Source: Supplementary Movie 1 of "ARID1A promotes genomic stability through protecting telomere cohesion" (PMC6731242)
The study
The authors work with human ovarian clear cell carcinoma lines that have or lack ARID1A, a subunit of the BAF (SWI/SNF) chromatin-remodelling complex, and examine chromosomes, cell division and cell survival.

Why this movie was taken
It is one of three films of mitosis in different lines. By file order and the supplement's label S1, this one is the RMG1 parental line, ARID1A wild-type and not knocked out; the other two are ARID1A-knockout RMG1 and ARID1A-mutated TOV21G. No label is visible in the first and last frames. One panel. DNA is stained with SiR-DNA (appears red, marks nuclei and chromosomes); microtubules are marked with Tubulin-GFP delivered by a BacMam virus (green). Inverted wide-field fluorescence microscope, 20x objective, 37 °C, 5% CO2. Filming lasted 24 h, but the movie was edited; the file has 61 frames, and the frame interval and scale are not given.

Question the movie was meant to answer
How do these cells go through mitosis, how do their chromosomes behave, and how long does division take?

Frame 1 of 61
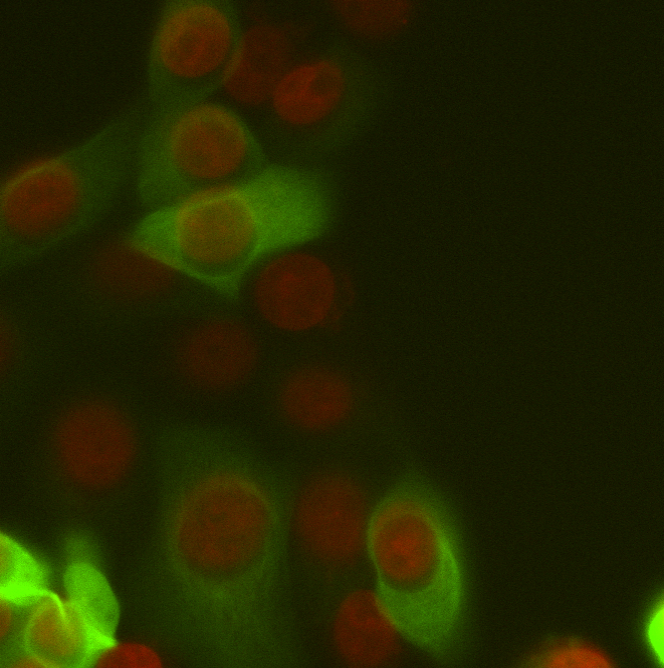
These ovarian carcinoma cells, probably the ARID1A wild-type RMG1 parental line, grow as a loose epithelial patch bordering open substrate. ARID1A belongs to the BAF complex, which repositions nucleosomes and so shapes gene expression and chromosome organisation. In a normal human division, chromatin condenses, the nuclear envelope breaks down, and interphase microtubules are rebuilt into a bipolar spindle. The spindle checkpoint holds anaphase until all kinetochores are attached; sister chromatids then separate and cytokinesis splits the cell. The film should show how faithfully and how quickly cells with intact ARID1A do this, as a baseline for the knockout and mutant lines.

At this moment every clearly visible cell is in interphase. SiR-DNA fills smooth, round-to-oval nuclei with no condensed chromosomes or metaphase plate, and Tubulin-GFP lies in the cytoplasm, largely excluded from nuclei and often denser around them, with no spindle. The nuclear envelopes are therefore probably intact. Tubulin-GFP varies from undetectable to very strong, most likely reflecting uneven BacMam delivery and expression rather than different microtubule content, so spindles will be readable only in some cells. A very bright cell cut off at the field's edge might be rounded, but its DNA is not visible, so its stage is unknown.

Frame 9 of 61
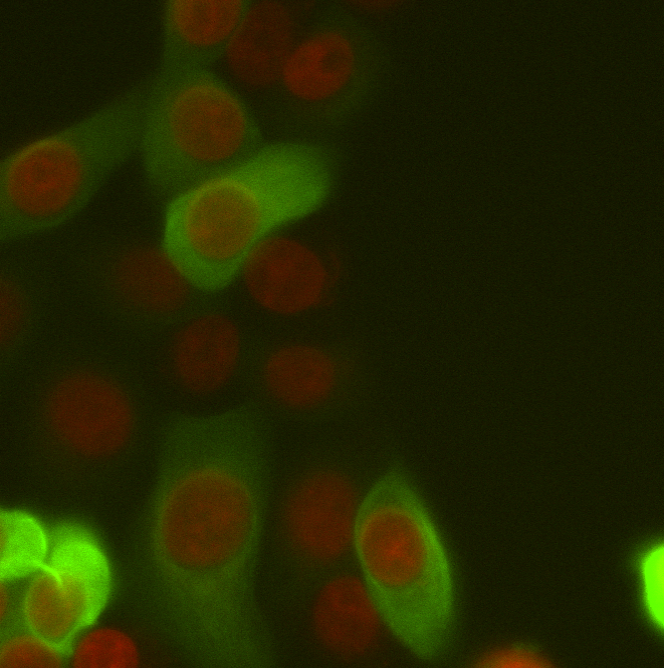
The cells stay in interphase over this interval, and what changes is their shape. No nucleus that can be followed condenses its chromatin: SiR-DNA still fills smooth, round-to-oval outlines, and Tubulin-GFP remains cytoplasmic with no spindle.

The strongly labelled cell in the upper group pulls in its pointed corners and becomes blunter on that side, while its broad lobe facing open substrate persists. The lens-shaped cell at the patch margin straightens into a more tapered form. Such changes probably reflect turnover of adhesions and actomyosin contraction, with microtubules adjusting to the new shape. They are not sufficient evidence of mitotic rounding, because the DNA is uncondensed.

In the very bright cluster, one lobe swells into a broad dome, and a dense tubulin line persists beside it. This could be a leftover intercellular bridge from an earlier division, or simply microtubules crowded along a cell border; no division was seen here.

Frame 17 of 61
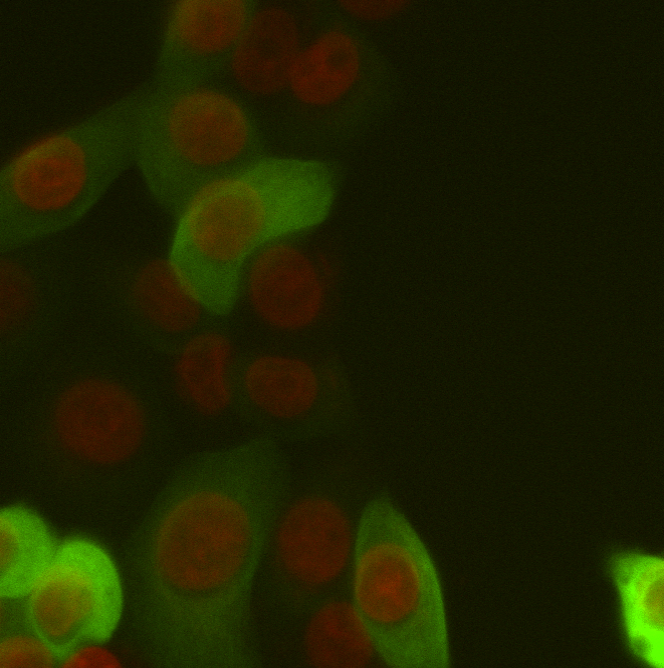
The cells remain in interphase, adjusting their shapes and moving against one another; no division has begun in any nucleus that can be followed. The very bright cell at the field's edge now shows an intact, rounded nucleus surrounded by Tubulin-GFP, with dark tubulin-free pockets, probably vacuoles, and an angular, spreading corner. This settles the earlier doubt: it is an interphase cell, not a mitotic one.

The strongly labelled cell in the upper group re-extends a pointed end between its neighbours and its outer lobe becomes angular, so its earlier blunting was reversible, as expected of adhesion turnover rather than mitotic rounding.

Mid-patch, one nucleus becomes flattened and indented on the side facing an approaching neighbour. Its chromatin stays diffuse, so this is probably mechanical compression or cytoskeletal pushing on a deformable nucleus, not condensation. In the bright cluster the dense tubulin line is no longer distinct, so it was not a lasting structure in this view, though a focus change could hide it.

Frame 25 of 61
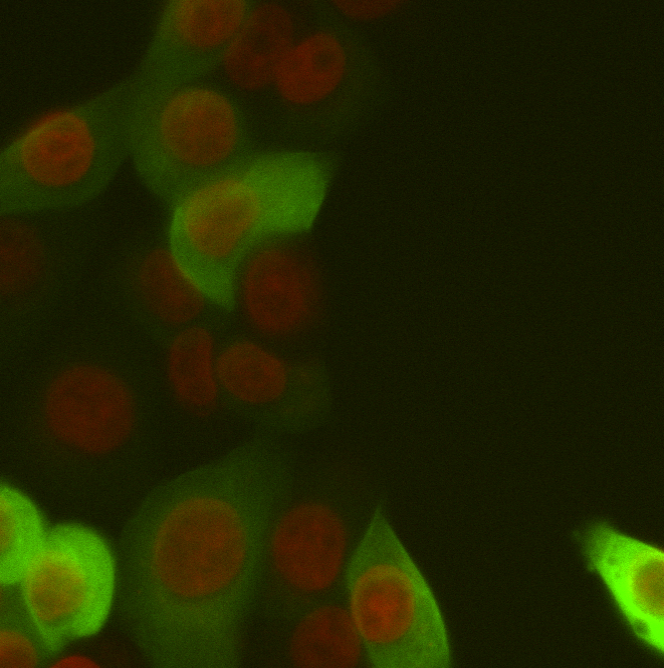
The cells are still in interphase, and this interval is about migration and reshaping rather than division: SiR-DNA stays diffuse within smooth nuclear outlines, and no Tubulin-GFP spindle forms.

The very bright, isolated cell progressively draws out its angular corner into a broad protrusion over open substrate, ending in an irregular tip, while its nucleus stays round and intact. Actin polymerisation at the leading edge probably drives this, with microtubules filling in behind; actin is not labelled. The cell at the patch margin does the reverse at its free end, narrowing gradually to a sharp point as its nucleus shifts away from it, which suggests the tip is retracting while still anchored.

Mid-patch, two neighbouring nuclei come almost into contact. The indented one stays narrow but loses much of its concavity, leaving an elongated outline. Its deformation is therefore reversible, but direct pressure from the neighbouring nucleus alone explains it poorly; cytoskeletal forces or rotation probably contribute.

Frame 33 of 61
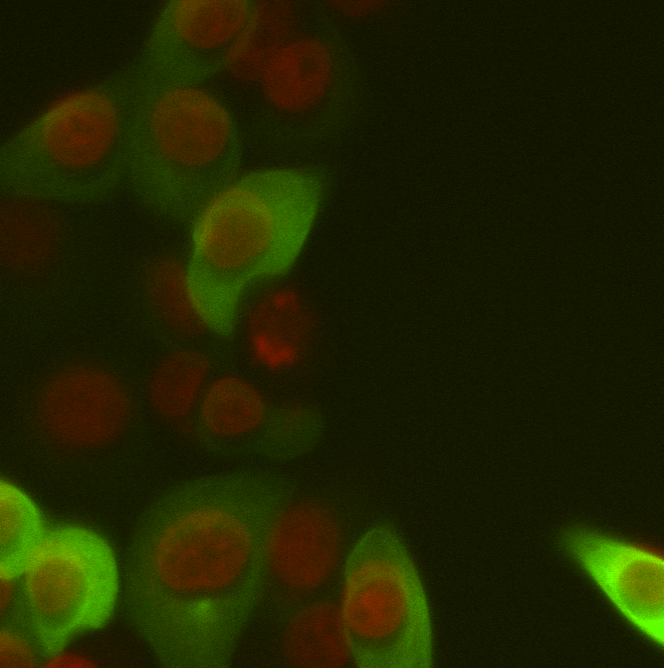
Two cells now leave interphase. The large cell in the lower patch is probably in prophase: its SiR-DNA becomes coarser, and a compact Tubulin-GFP focus with faint radiating signal appears beside the nucleus at the very end of the interval. This is most likely a maturing centrosome, which in human cells recruits γ-tubulin and nucleates more microtubules before mitosis. The nucleus flattens on that side, probably pushed in by those microtubules, while the cell withdraws its long extension and rounds its upper edge. Its nuclear outline is still smooth, so the envelope has probably not broken down. One focus is visible; the centrosomes may be unseparated, or the second out of focus.

The cell beneath the strongly labelled one is further along. Its chromatin first turns grainy, then quickly gathers into bright clumps, mostly at one end with smaller ones opposite. Prometaphase with unaligned chromosomes is the likeliest reading, but without detectable tubulin its spindle cannot be checked, and apoptotic condensation remains possible.

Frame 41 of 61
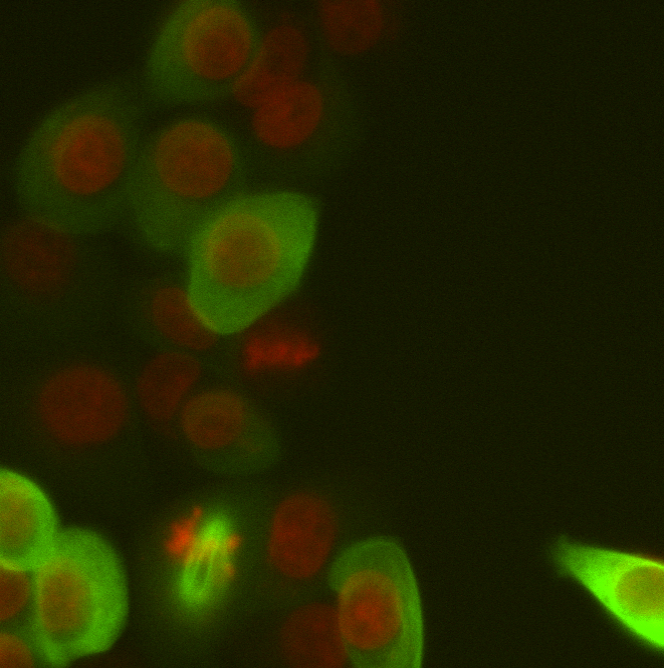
The large lower cell enters prometaphase and builds a bipolar spindle. Its chromatin condenses into separate clumps and the smooth nuclear outline is lost, so the envelope has probably broken down. Two Tubulin-GFP poles then appear on the same side of the chromosomes and move apart, probably pushed by kinesin-5, while dense microtubule bundles form between them. Cytoplasmic Tubulin-GFP dims, consistent with tubulin entering the spindle, though rounding out of focus may add to this. Because the spindle assembled beside the chromosomes, most still lie along one flank, with a smaller group opposite; they are not yet aligned. In other human cells, incomplete centrosome separation at breakdown raises the risk of faulty attachments, but no error is shown here.

The upper mitotic cell quickly gathers its clumps into a plate, making apoptosis unlikely. The plate turns, probably with its unseen spindle, and ends broader and looser. That could be tilt or very early anaphase; two separate chromosome sets are not resolved.

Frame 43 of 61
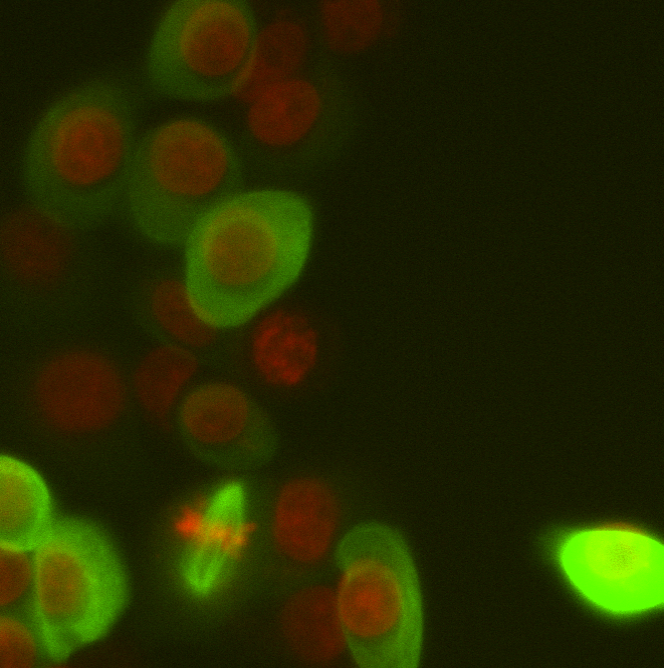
The large lower cell is drawing its chromosomes toward the spindle equator. SiR-DNA now forms an irregular band across the Tubulin-GFP bundles, so chromosomes that lay mainly along the flanks are becoming aligned; kinetochore motors and microtubule attachment probably drive this. The poles also move farther apart, by outward sliding or by the spindle tilting flatter into view. A dense clump still projects beyond one side of the spindle, so this is late prometaphase rather than a finished metaphase plate.

The upper mitotic cell's plate opens within two frames into a rounded, clumpy disc. It widens mainly across the plate's face, the direction in which sister chromatids would part, and reaches more than twice the thickness it had when seen edge-on. Two readings fit: the sisters are just starting to separate, or the plate is turning face-on as its unseen spindle tilts. Two sets are not yet resolved.

The very bright cell rapidly withdraws its protrusion and rounds up, and Tubulin-GFP brightens as the cell presumably thickens. SiR-DNA still fills a smooth, round nucleus with no condensed chromosomes, so simple retraction is the better reading, although very early mitotic rounding would look similar.

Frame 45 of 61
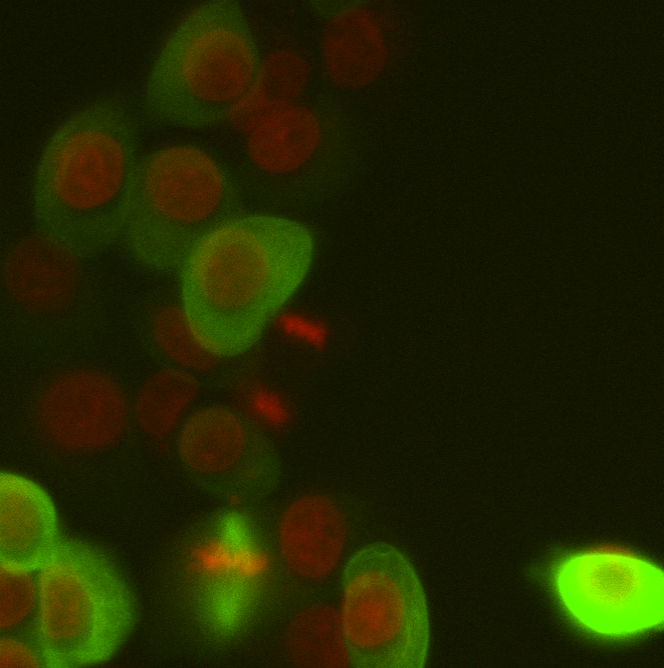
The upper mitotic cell enters anaphase and begins cytokinesis. Its single chromosome disc is replaced within one frame by two facing sets of SiR-DNA, which then move farther apart, their spacing growing by nearly half in the next frame, and compact into short bars. They part roughly along the direction in which the disc had widened, so that widening was more likely the start of separation than a plate turned fully face-on. This implies that the spindle checkpoint has been satisfied and separase has cut cohesin, releasing sister chromatids to be pulled and pushed apart by the unlabelled spindle. The gap holds no visible bridge or lagging chromosome, although one set is blurred and fine threads would be missed.

Faint SiR-DNA signal in the cytoplasm outlines this cell. Its free side is still convex when the sets first part, then bends inward between them one frame later, so a cleavage furrow is forming.

The large lower cell remains before anaphase. Its projecting clump draws in and the chromosomes form a tighter, still ragged band across the spindle, which rotates and partly blurs. A small SiR-DNA spot lies just beyond one pole; it could be an unaligned chromosome, which would keep the checkpoint active, or debris.

The very bright cell keeps a round, uncondensed nucleus, so its rounding looks like retraction rather than mitotic entry.

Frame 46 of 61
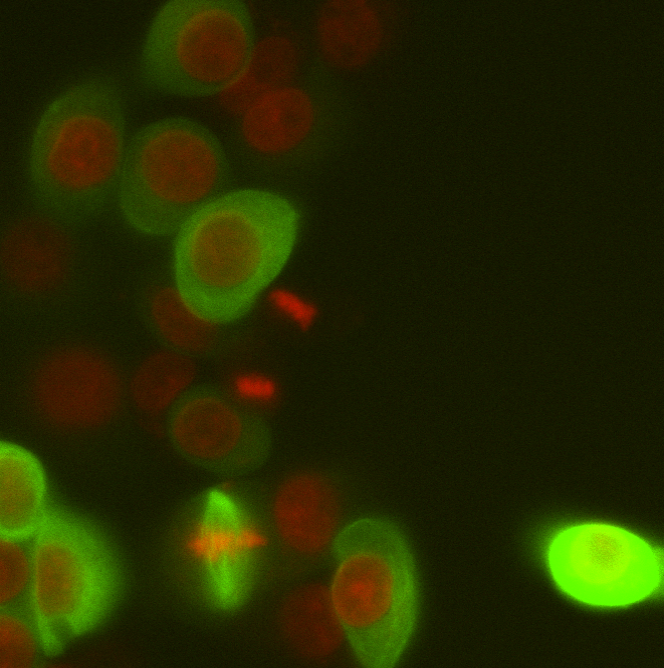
The upper cell is in late anaphase and is cleaving in two. Both SiR-DNA bars are now sharp and compact, with no visible bridge or lagging chromosome between them; because the set that was blurred is now in focus, this strengthens the case for faithful segregation, although very fine threads could still be missed. Faint cytoplasmic SiR-DNA signal shows a deep cleft between the bars on the cell's free side, about half as far from the line joining them as one frame earlier, so an actomyosin ring is probably closing there. The side against the neighbours cannot be followed, so complete separation is not established. The sets move only slightly farther apart, so the fast phase of chromosome separation is over, and one bar turns so that the two are no longer parallel. Neither set has decondensed.

The large lower cell holds a sharply focused bipolar spindle at nearly constant length, with its chromosomes in a narrower equatorial band. This is close to metaphase, but chromosomes still protrude beyond both sides of the spindle. The small SiR-DNA spot persists faintly near one pole, so an unaligned chromosome remains possible.

The very bright cell retracts into a smoother oval with its nuclear outline still visible, showing no mitotic condensation.

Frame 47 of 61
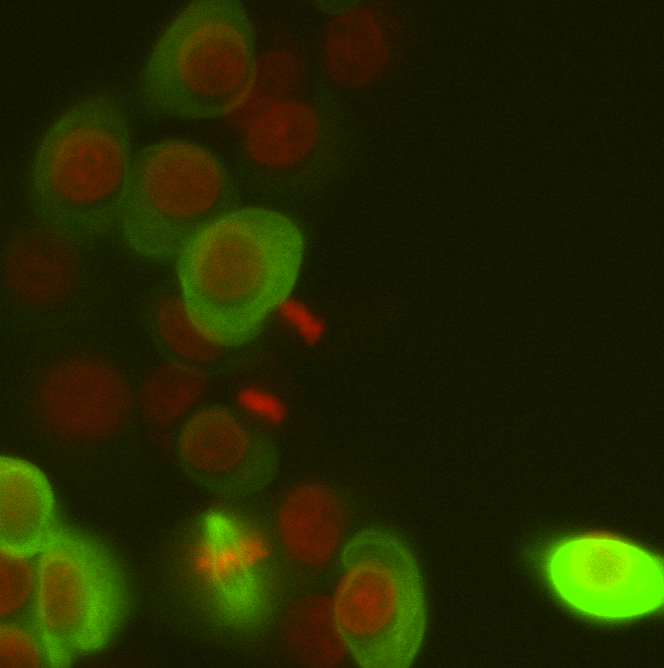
The upper cell has nearly completed division into two bodies. The cleft between its two SiR-DNA bars stays deep, with almost no cytoplasmic signal left on its free side, and the daughter nearer the strongly labelled cell sends a thin extension out over open substrate, so it is already starting to spread again. The bars edge slightly farther apart, and the one that had turned swings back so that they are almost parallel. Residual spindle elongation (anaphase B) or the daughters pulling away from each other could both explain the small movement. Both sets stay compact, the gap shows no bridge or lagging chromosome, and nuclear re-formation has not visibly begun.

The large lower cell is still before anaphase. Its bipolar spindle tilts, and the chromosome band tilts with it, as expected if chromosomes are attached to the microtubules. Separate Tubulin-GFP bundles, probably including kinetochore fibres, now cross the band, while one half of the spindle blurs, suggesting it tips out of focus. The band remains ragged and looks looser, so alignment is not clearly better. The small spot near the pole is no longer visible; it may have joined the band or left focus.

The very bright cell keeps its rounded nuclear outline, still without signs of mitosis.

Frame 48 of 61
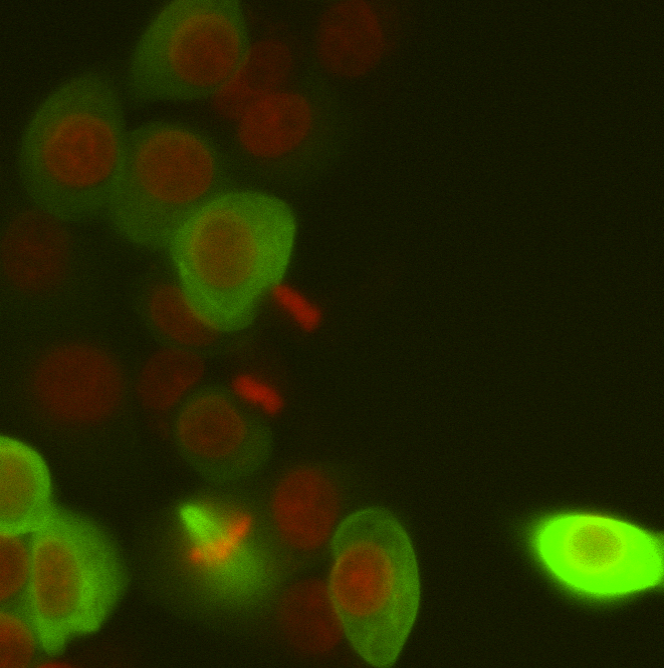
The large lower cell comes closest yet to metaphase. Its SiR-DNA gathers from a ragged band with separate protrusions into a narrower, nearly continuous plate across the spindle. The plate and Tubulin-GFP spindle swing round together, keeping the chromosomes roughly perpendicular to the pole-to-pole axis, as expected if kinetochore fibres hold them. Cortical dynein pulling on astral microtubules probably drives the rotation, though neither is resolved. One half-spindle tapers to a sharp pole while the other is blurred, so the spindle still tips through focus and some of the tightening could be a change of view. The sisters have not separated, and unaligned chromosomes out of focus cannot be excluded.

The upper cell's two chromosome sets stay compact, parallel and almost the same distance apart, so chromosome separation has ended; decondensation has not begun. The cleft between the daughters persists, and the one facing open substrate keeps reaching outward, which fits daughters re-attaching after cleavage.

The very bright cell's round, tubulin-poor nucleus is clearer, further favouring interphase retraction over mitotic entry.

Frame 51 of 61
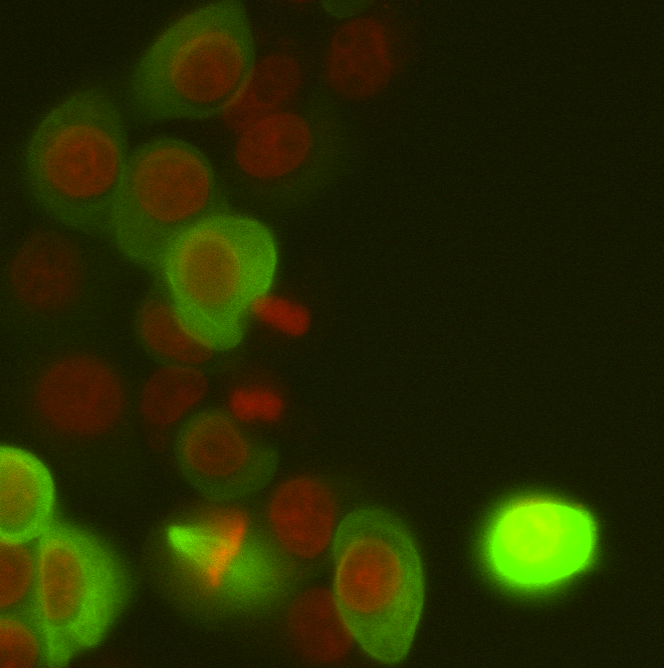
The very bright cell shifts from slow retraction to abrupt rounding without entering mitosis. Small blebs appear along its edge, then it loses its tapered attachment and becomes compact. SiR-DNA still fills one smooth, round nucleus with no condensed chromosomes, clearly set off from the cytoplasm, so the nuclear envelope has probably not broken down. Tubulin-GFP signal does spread across the formerly dark nucleus, but it reaches the top of the display range, as expected when a very bright cell thickens above and below its nucleus. Loss of adhesion is the likeliest reading; blebbing leaves stress or early cell death possible.

The large lower cell is now probably in metaphase. Its chromosomes hold a narrower plate that turns with the spindle, and Tubulin-GFP bundles fan from one focused pole to the plate, consistent with kinetochore fibres. The sisters remain together, so the checkpoint may still be active.

In the upper cell, the two chromosome sets stay at the same spacing and become thicker and softer-edged, probably entering telophase, although tilt contributes. No bridge is visible.

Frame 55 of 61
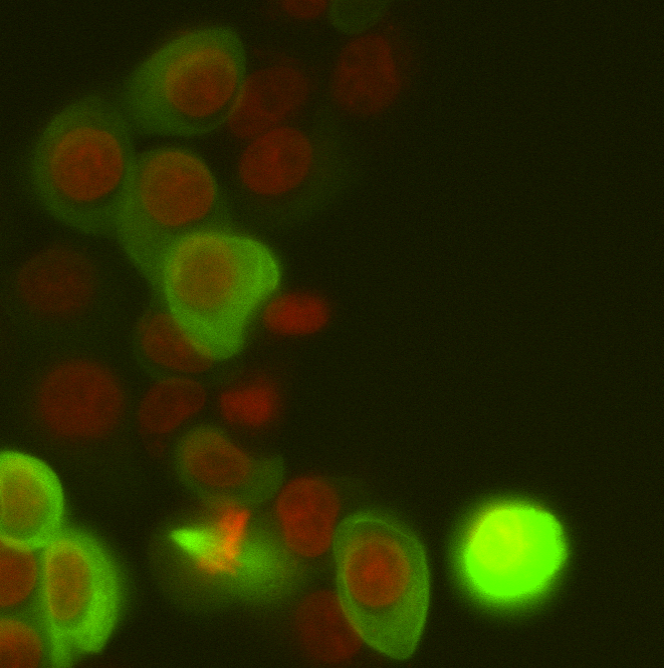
The upper cell's two chromosome sets are becoming daughter nuclei. Their SiR-DNA changes gradually from compact bars into broader, softer masses, the upper one now a smooth oval, while their separation grows little. This supports telophase: chromatin is relaxing and nuclear envelopes are probably reforming, presumably as mitotic kinase activity falls. No DNA bridge or micronucleus is visible. The gap of low cytoplasmic signal between the two masses persists, so the daughters remain cleaved from each other; whether a thin intercellular bridge still joins them cannot be seen.

The large lower cell stays before anaphase, and its plate is not stable. The chromosomes loosen into clumps, tighten again, then end as a ragged band with a group projecting toward the focused pole, while the Tubulin-GFP half-spindle stays intact. Chromosome oscillation or incomplete alignment could explain this, as could spindle tilt. My metaphase call is therefore less secure, and an active checkpoint would account for the wait.

The very bright cell becomes nearly circular, yet SiR-DNA still marks one round nucleus with uncondensed chromatin. Rounding with an intact nucleus fits detachment or stress rather than mitosis; early death is not excluded.

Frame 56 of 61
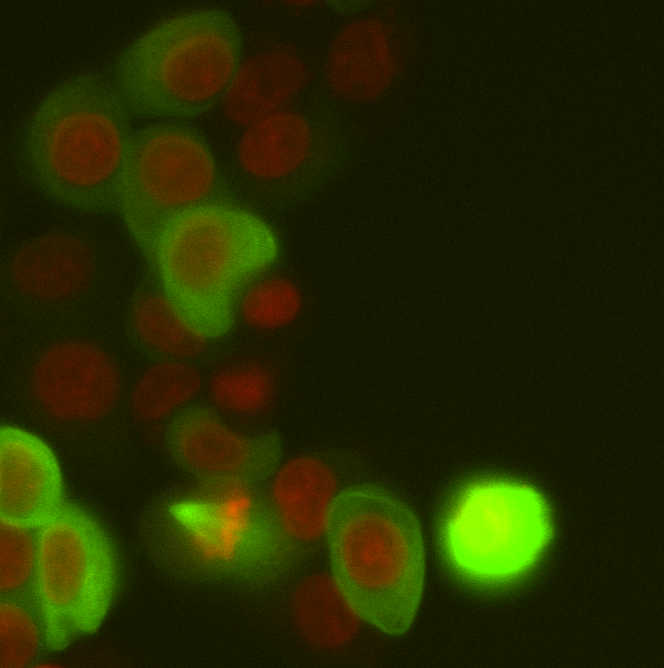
The upper cell's daughters continue through telophase. The upper daughter nucleus rounds from a flat oval into a plumper shape and moves back toward the patch, beside the concave edge of the strongly labelled cell, so the two nuclei end slightly closer together. Chromosome separation is therefore over, and this movement probably reflects the daughter cells relaxing and re-adhering after cleavage rather than spindle forces. The lower nucleus is softer and dimmer, consistent with decondensation or a small focus change. No bridge or micronucleus is visible, and the cleft between the daughters remains.

The large lower cell has not entered anaphase. Its Tubulin-GFP bundles still converge on one focused pole, and the chromosomes stay in a single clumpy band with a ragged edge facing that pole. A persistent checkpoint signal from poorly attached kinetochores would explain the delay, but is not shown.

The very bright cell stays rounded around an intact, uncondensed nucleus, so it is not dividing; whether it is only detached or is dying is unresolved.

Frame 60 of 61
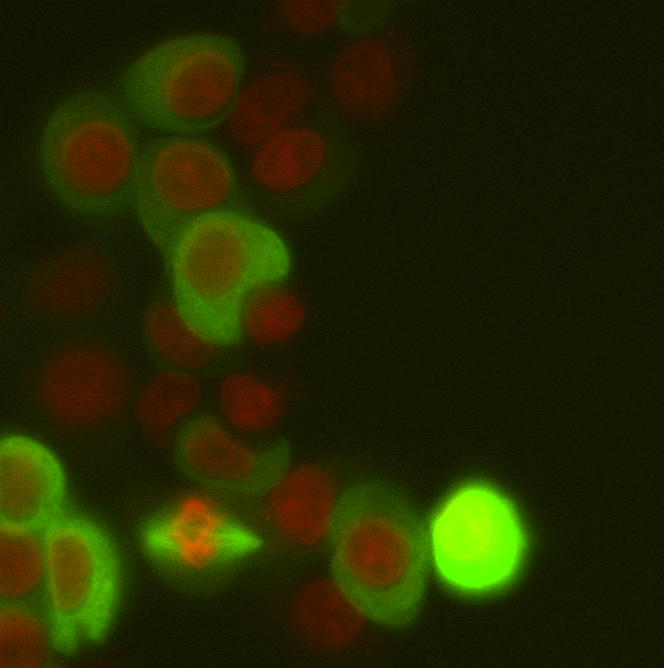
The large lower cell brings both spindle poles into focus together, and its chromosomes are either still at metaphase or just entering anaphase. Its ragged SiR-DNA band first tightens into a straight plate across the Tubulin-GFP bundles, then opens within one frame into a ring with a gap at its centre. Sister chromatids starting to part, still joined in view at the plate's edges, would look like this. A tilted plate seen as a ring around the central microtubules would too, so separation is not established.

The upper cell's daughter nuclei become larger, dimmer and smoothly outlined at a constant distance, so chromatin has largely relaxed and envelopes have probably re-formed. No bridge or micronucleus is visible, which supports faithful segregation.

The very bright cell stays round, comes up against the patch-margin cell and briefly blebs. SiR-DNA keeps filling one round nucleus without condensing or fragmenting, so neither mitosis nor late apoptosis is under way; detachment, stress or early death remains possible.

